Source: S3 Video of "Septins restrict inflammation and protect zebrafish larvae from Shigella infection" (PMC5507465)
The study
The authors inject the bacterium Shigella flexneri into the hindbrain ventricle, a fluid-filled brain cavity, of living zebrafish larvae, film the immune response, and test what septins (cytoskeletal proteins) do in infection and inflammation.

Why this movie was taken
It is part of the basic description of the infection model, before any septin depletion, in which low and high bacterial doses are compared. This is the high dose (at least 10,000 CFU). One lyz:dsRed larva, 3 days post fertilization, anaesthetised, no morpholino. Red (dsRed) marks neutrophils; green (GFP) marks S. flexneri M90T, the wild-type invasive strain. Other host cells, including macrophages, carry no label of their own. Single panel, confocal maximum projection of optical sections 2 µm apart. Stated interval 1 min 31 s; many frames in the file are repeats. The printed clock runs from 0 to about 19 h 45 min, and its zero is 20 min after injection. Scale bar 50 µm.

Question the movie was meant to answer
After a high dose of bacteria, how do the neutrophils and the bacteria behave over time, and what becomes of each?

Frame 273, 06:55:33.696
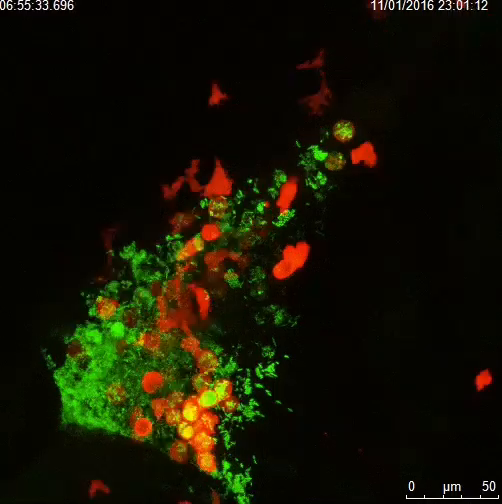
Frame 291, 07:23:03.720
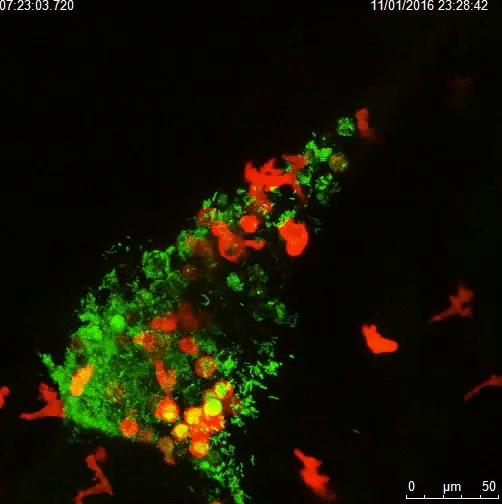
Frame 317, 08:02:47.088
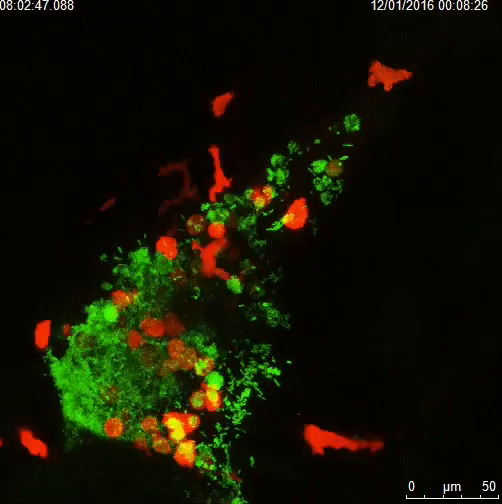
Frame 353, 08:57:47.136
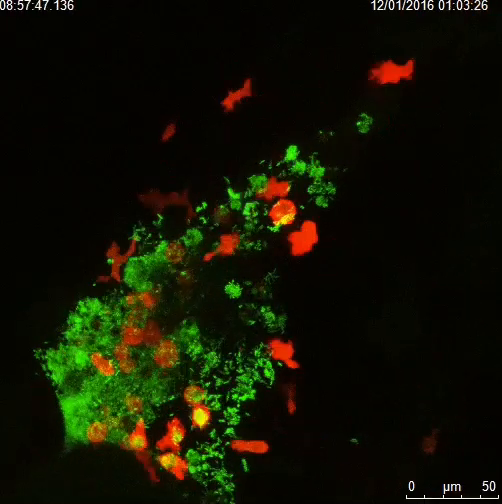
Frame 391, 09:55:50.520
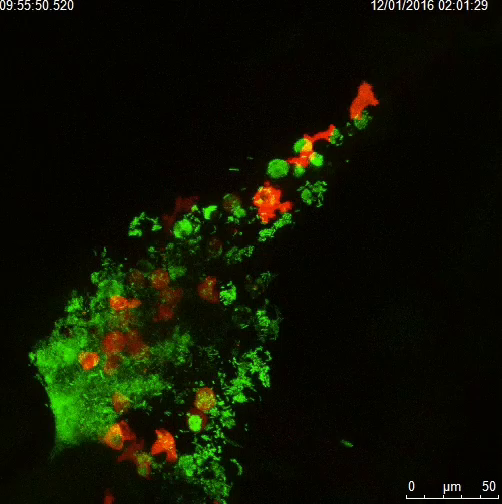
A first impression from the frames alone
Neutrophils sit arrested for a long time, then lose dsRed within minutes. Seen: spheres hold a steady dsRed level while barely moving, then lose it between closely spaced time points (about 7 h 01 to 7 h 04 in the carpet, 7 h 08 to 7 h 14 at the tip, 11 h 12 to 11 h 15 for the long-anchored cell). One leaves a compact cluster of rods, others leave almost nothing. Inference: arrest and membrane failure are two separate steps, and the second is lytic. A heavy visible GFP load is not needed. Established: Shigella causes lytic death in macrophages; the death programme of neutrophils in this setting is not shown here.

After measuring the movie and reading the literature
Rounded neutrophils wait, then lose dye within minutes
In one heavily infected zebrafish larva, 8 of 11 round, slow neutrophils that could be followed to their end lost most of their red dye within about three minutes after holding it for one hour or more, and in 1 of 3 cases that could be tested a brief red cloud appeared around the spot, as if the cell had burst.

What cannot be tested comes first. Without a membrane dye, the z-stacks or a mutant movie, rupture, its cause and the death programme remain inference. Of the tests that could be run, the red cloud expected from a bursting cell appeared in 1 of 3 events.

The observation itself holds. Kept frames are 3 min 3 s apart and none is a repeat. The tip cell holds a steady red level for at least 134 min, then falls from 120 to 58 to 41 while its GFP rods stay as a ball. The carpet cell falls from 178 to 50 to 28 after about an hour. The anchored cell falls from 237 to 37 in one step. A search for long-lived red blobs that go dark gave 21 endings; of 14 inspected, five were abrupt after 76-168 min of tracking, three faded over about 12-24 min and six were rejected or unclear. With the three named cells that makes 8 of 11 abrupt. This is not a population fraction: the search favours slow, long-lived cells and missed all three named ones.

Rupture is the best reading of the abrupt cases. When the bright anchored cell disappears, the ring around it rises to 18.2 from 11.6+/-1.0 and falls back, with no change at three control places. At the tip, the rods and the unchanged neighbour exclude a focus change. Against it, neither tip cell gave a cloud, red later returned at one site (f301, cause unresolved), and a low-dose sphere vanished and came back. Two cells had already dimmed by about a fifth to a third before their last step.

The two-step interpretation is only partly supported. The anchored cell kept changing shape and was a smooth sphere for only 12-21 min before loss. Several cells showed few bright rods, but a projection through a green carpet cannot establish a low load. In one cell, the tip cell, GFP rose by about 45% while red was flat, which suggests, without proving, bacterial growth inside a still-intact cell.

The same detector found no clean case in 0 of 3 low-dose movies, a weak negative given its misses and the 4-min sampling of two of them.

The source paper already reports that these neutrophils fail, fill with bacteria and die, and shows frames in Fig 1F without single-cell timing. The nearest known result is the same model's infected macrophages, which round up, burst and lose their red label; in wound swarms, zebrafish pioneer neutrophils round, stop and later spill their contents. What is left as new is the timing in Shigella-exposed neutrophils of one larva: a new case of a known kind.

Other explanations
1. Leaving the imaged volume or focus: about 0.15 for individual cells without a cloud. For: one S2 sphere vanished and returned; red came back at the f301 site. Against: rods stay at the tip, neighbours unchanged, one cloud.
2. Bleaching or display scaling: <0.03 for the steps (single-cell); it may account for the slow declines before f333 and f567.
3. Uptake by an unlabelled macrophage: about 0.05; dsRed resists acid (established) and a 3-min loss does not fit, but macrophages are invisible here.
4. NET-type release or pyroptosis: cannot be told apart; both are kinds of lysis.
5. Apoptosis followed by secondary rupture: about 0.15 as the route; no fragmentation seen at this resolution.
6. Overlap of two cells: affects part of the carpet cell's history.

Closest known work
Nearest: PMC3764221 (opened), zebrafish S. flexneri: infected macrophages 'progressively round up and burst', death read from loss of the red label; EM membrane rupture; lysis of leukocytes in p62 morphants. Same order and readout; differs in cell type and site.
PMC8298094 (opened): zebrafish wound swarms, pioneer neutrophil stops, rounds, excludes PI, initiation phase 36+/-7 min, then pioneer and early swarmers release cell contents. Same order in neutrophils; differs in setting and shorter delay.
PMC5507465 (source, opened): says these neutrophils die; no single-cell course.
PMC6980646 (opened): S. sonnei promotes neutrophil death in zebrafish, TEM suggests necrosis; no single-cell kinetics in the passages.
PMC10184671 (opened): automated neutrophil counts; no lysis kinetics in the passages.
PMC12830592 (title and abstract only): death pathways in Salmonella infection.
Left as new: the timing (tracked 1-3 h, then one 3-min step in 8 of 11 cells) for neutrophils exposed to Shigella, in one larva.

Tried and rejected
First tracks followed the wrong cells (scaled sheet coordinates); redone and checked by montage, though the anchored-cell track still failed about f391-433. Swelling before loss: unproven (overlap in the carpet, tip radius flat). Red cloud as a general sign: 1 of 3. Detector hits that were green bleed-through, edge cells or passers-by dropped by eye; 7 of 21 not inspected. S2 sphere rejected because it returned. 'Load is irrelevant': not testable in the projection. Earlier wording that all 21 hits were inspected, and a 20-40 min sphere time for the anchored cell, corrected here.

